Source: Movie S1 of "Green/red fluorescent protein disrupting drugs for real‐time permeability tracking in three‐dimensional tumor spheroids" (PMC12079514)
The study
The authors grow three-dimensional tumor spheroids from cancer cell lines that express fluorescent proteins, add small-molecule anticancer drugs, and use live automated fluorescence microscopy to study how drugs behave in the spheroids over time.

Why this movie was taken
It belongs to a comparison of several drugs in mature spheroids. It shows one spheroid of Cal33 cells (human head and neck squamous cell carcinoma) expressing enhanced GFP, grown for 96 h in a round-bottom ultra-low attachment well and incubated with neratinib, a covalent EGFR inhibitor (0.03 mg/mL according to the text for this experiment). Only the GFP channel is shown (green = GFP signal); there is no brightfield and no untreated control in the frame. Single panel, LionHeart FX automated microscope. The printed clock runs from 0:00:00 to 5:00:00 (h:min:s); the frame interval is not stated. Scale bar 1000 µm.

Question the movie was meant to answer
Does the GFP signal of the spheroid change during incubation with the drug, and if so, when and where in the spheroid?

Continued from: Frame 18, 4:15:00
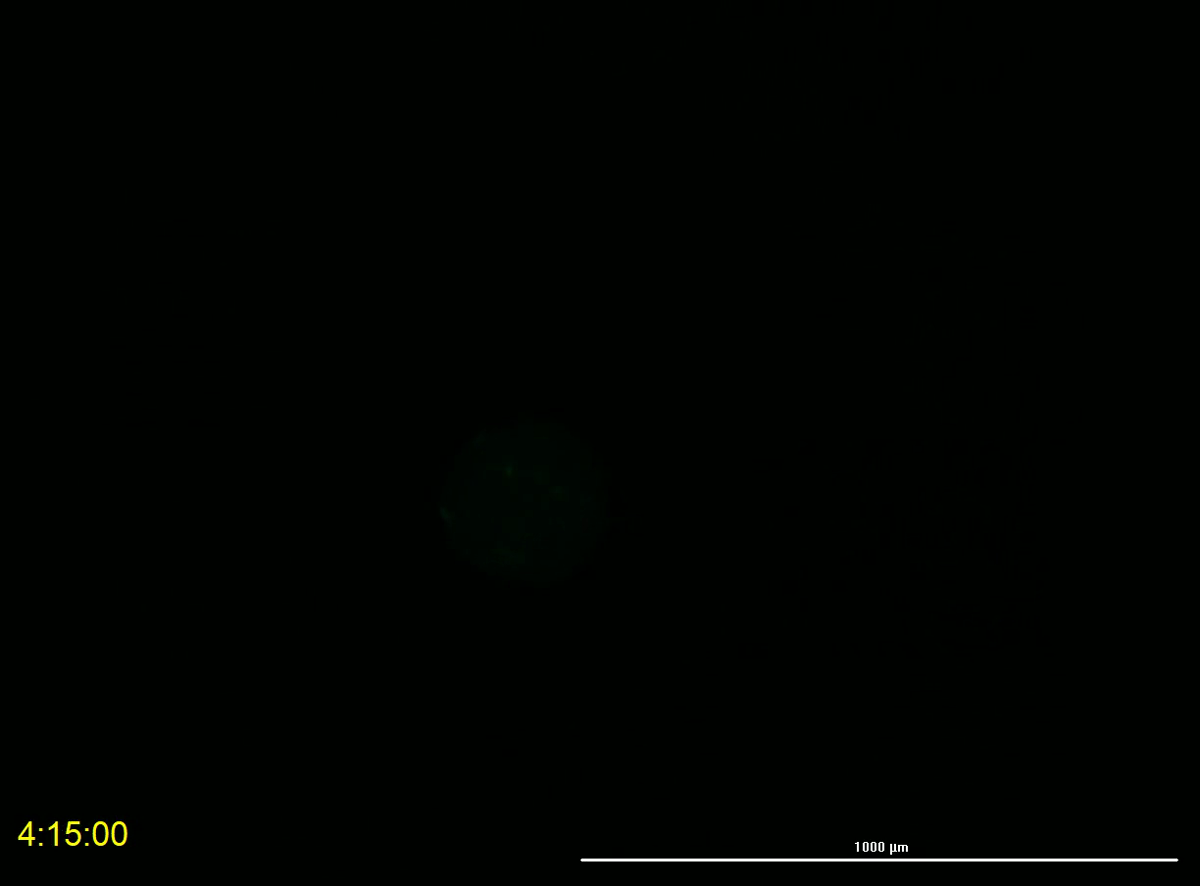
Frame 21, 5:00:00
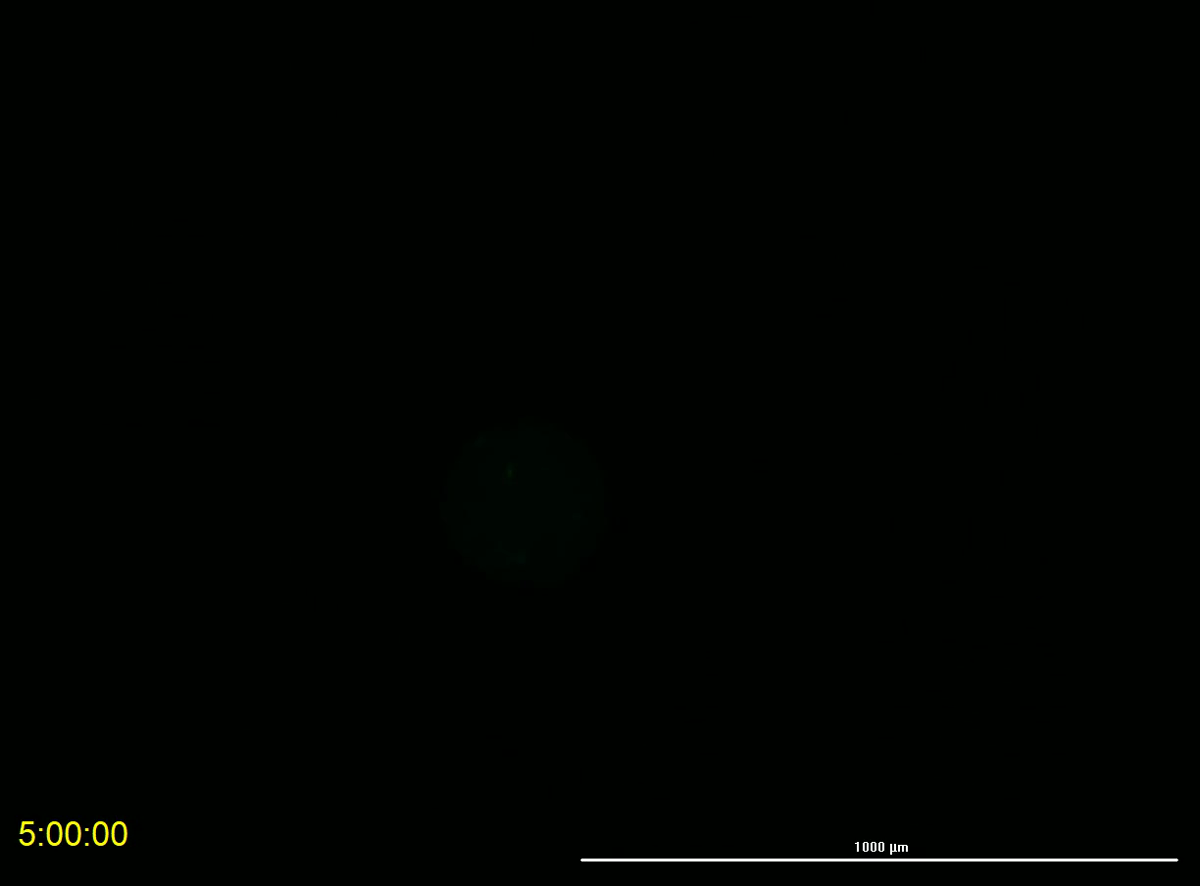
Almost every cell has now lost its GFP, and little more changes over these 45 minutes: the faint disc's total signal drifts down by only about a tenth. The spot on the left margin keeps its brightness through 4:45 and is missing only at 5:00, as is a fainter one toward the right flank. Video compression smooths the weakest detail over the whole disc in that last frame, so their absence there is not secure evidence that two more cells failed. The marginal spot may still be condensed remains or a tolerant cell. The upper interior spot stays in place at nearly the same brightness, and could be a last intact cell or condensed remains.

The faint disc measures about 270–275 µm, and the companion brightfield recording shows the body still whole at about 287 µm, so the dead mass holds together, probably through surviving contacts and matrix, even though its cells have emptied. Small particles have collected in the medium around it; they could be cell fragments or drug coming out of solution. Any signal left in the disc is probably bound GFP or autofluorescence.

Overall, GFP was lost from the rim inward, mostly between about 0:30 and 3:30, then from scattered holdouts. That pattern supports progressive membrane failure, but without a viability dye or an untreated control, neither death nor neratinib as its cause is proven here.

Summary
The spheroid is a cohesive ball of Cal33 cells, each holding its own cytosolic GFP while its membrane stays intact. Drug must enter through the outer layers, so rim cells meet it first. At 0:00 a smooth mass about 260 µm across glows throughout. By 0:15 it has swollen to about 285 µm and its interior has dimmed, but total GFP is almost unchanged, so the protein has mostly been spread out, not lost. At 0:30 the rim turns ragged while the interior holds its signal. Outer cells then fade in place, and the bright core narrows to about 210 µm at 1:15 and 150 µm at 2:00. By 2:45 inner cells fade in patches, and by 3:30 only scattered spots remain. Two interior spots go out by 4:00, one after the other; an upper interior spot lasts to the end, and one on the left margin lasts to at least 4:45. A faint disc persists, and brightfield of the same spheroid (a companion movie) shows the body still whole at about 287 µm, so the emptied cells hold together. Leakage through failing membranes best explains losses this fast, but the movie does not show membrane rupture directly.

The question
Yes: the spheroid loses almost all its GFP during incubation. After early swelling and dimming with little loss of total signal (0:00 to 0:15), cells fade from the rim inward (0:30, 1:15, 2:00), then patchily in the core (2:45), with near-complete loss by 3:30 and a few late holdouts. The movie answers when and where clearly for this one spheroid, although widefield light mixes depths and saturation may hide small early losses. It answers why only partly. Uniform bleaching would not spare the core, and companion Cal33 spheroids imaged every 15 minutes behave differently: with afatinib GFP holds until about 2:00 and then fades across the whole section, and with osimertinib it dims without a dark shell and well over a third remains at 5:00. Imaging alone is therefore an unlikely cause of the inward front. But without an untreated or solvent control, a viability dye or replicates, neither cell death nor neratinib as its cause is proven.

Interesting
The loss front moves roughly 25–30 µm per 45 minutes. Unhindered small-molecule diffusion could cross this radius within minutes, but a drug-sized dye took about 30 to 125 minutes to plateau in the core of HepG2 spheroids (PMC6425026). Slow penetration, trapping of drug by outer cells, or killing that needs accumulated exposure could each set the pace; more vulnerable rim cells could also produce the gradient. The slow front is fairly certain, its cause is not. Vary dose and spheroid size, and map drug in sections by mass spectrometry imaging.

The spheroid swells before its rim fades, partly shrinks back by 0:30, then widens again to about 290 µm as its shell empties. The first swelling also occurs with afatinib and osimertinib, so it probably reflects dosing or conditions common to all three and need not be early neratinib damage; the second accompanies GFP loss and may come from water entering or contacts loosening. I am confident of the enlargement, less so of its cause. Image in 3D with a membrane-impermeant dye, using solvent and osmolarity controls.

A few cells, one at the exposed margin, keep signal for hours after their neighbours. They may be tolerant cells or condensed remains; confidence is low. Combine a death dye with single-cell tracking, then test for regrowth after washout.

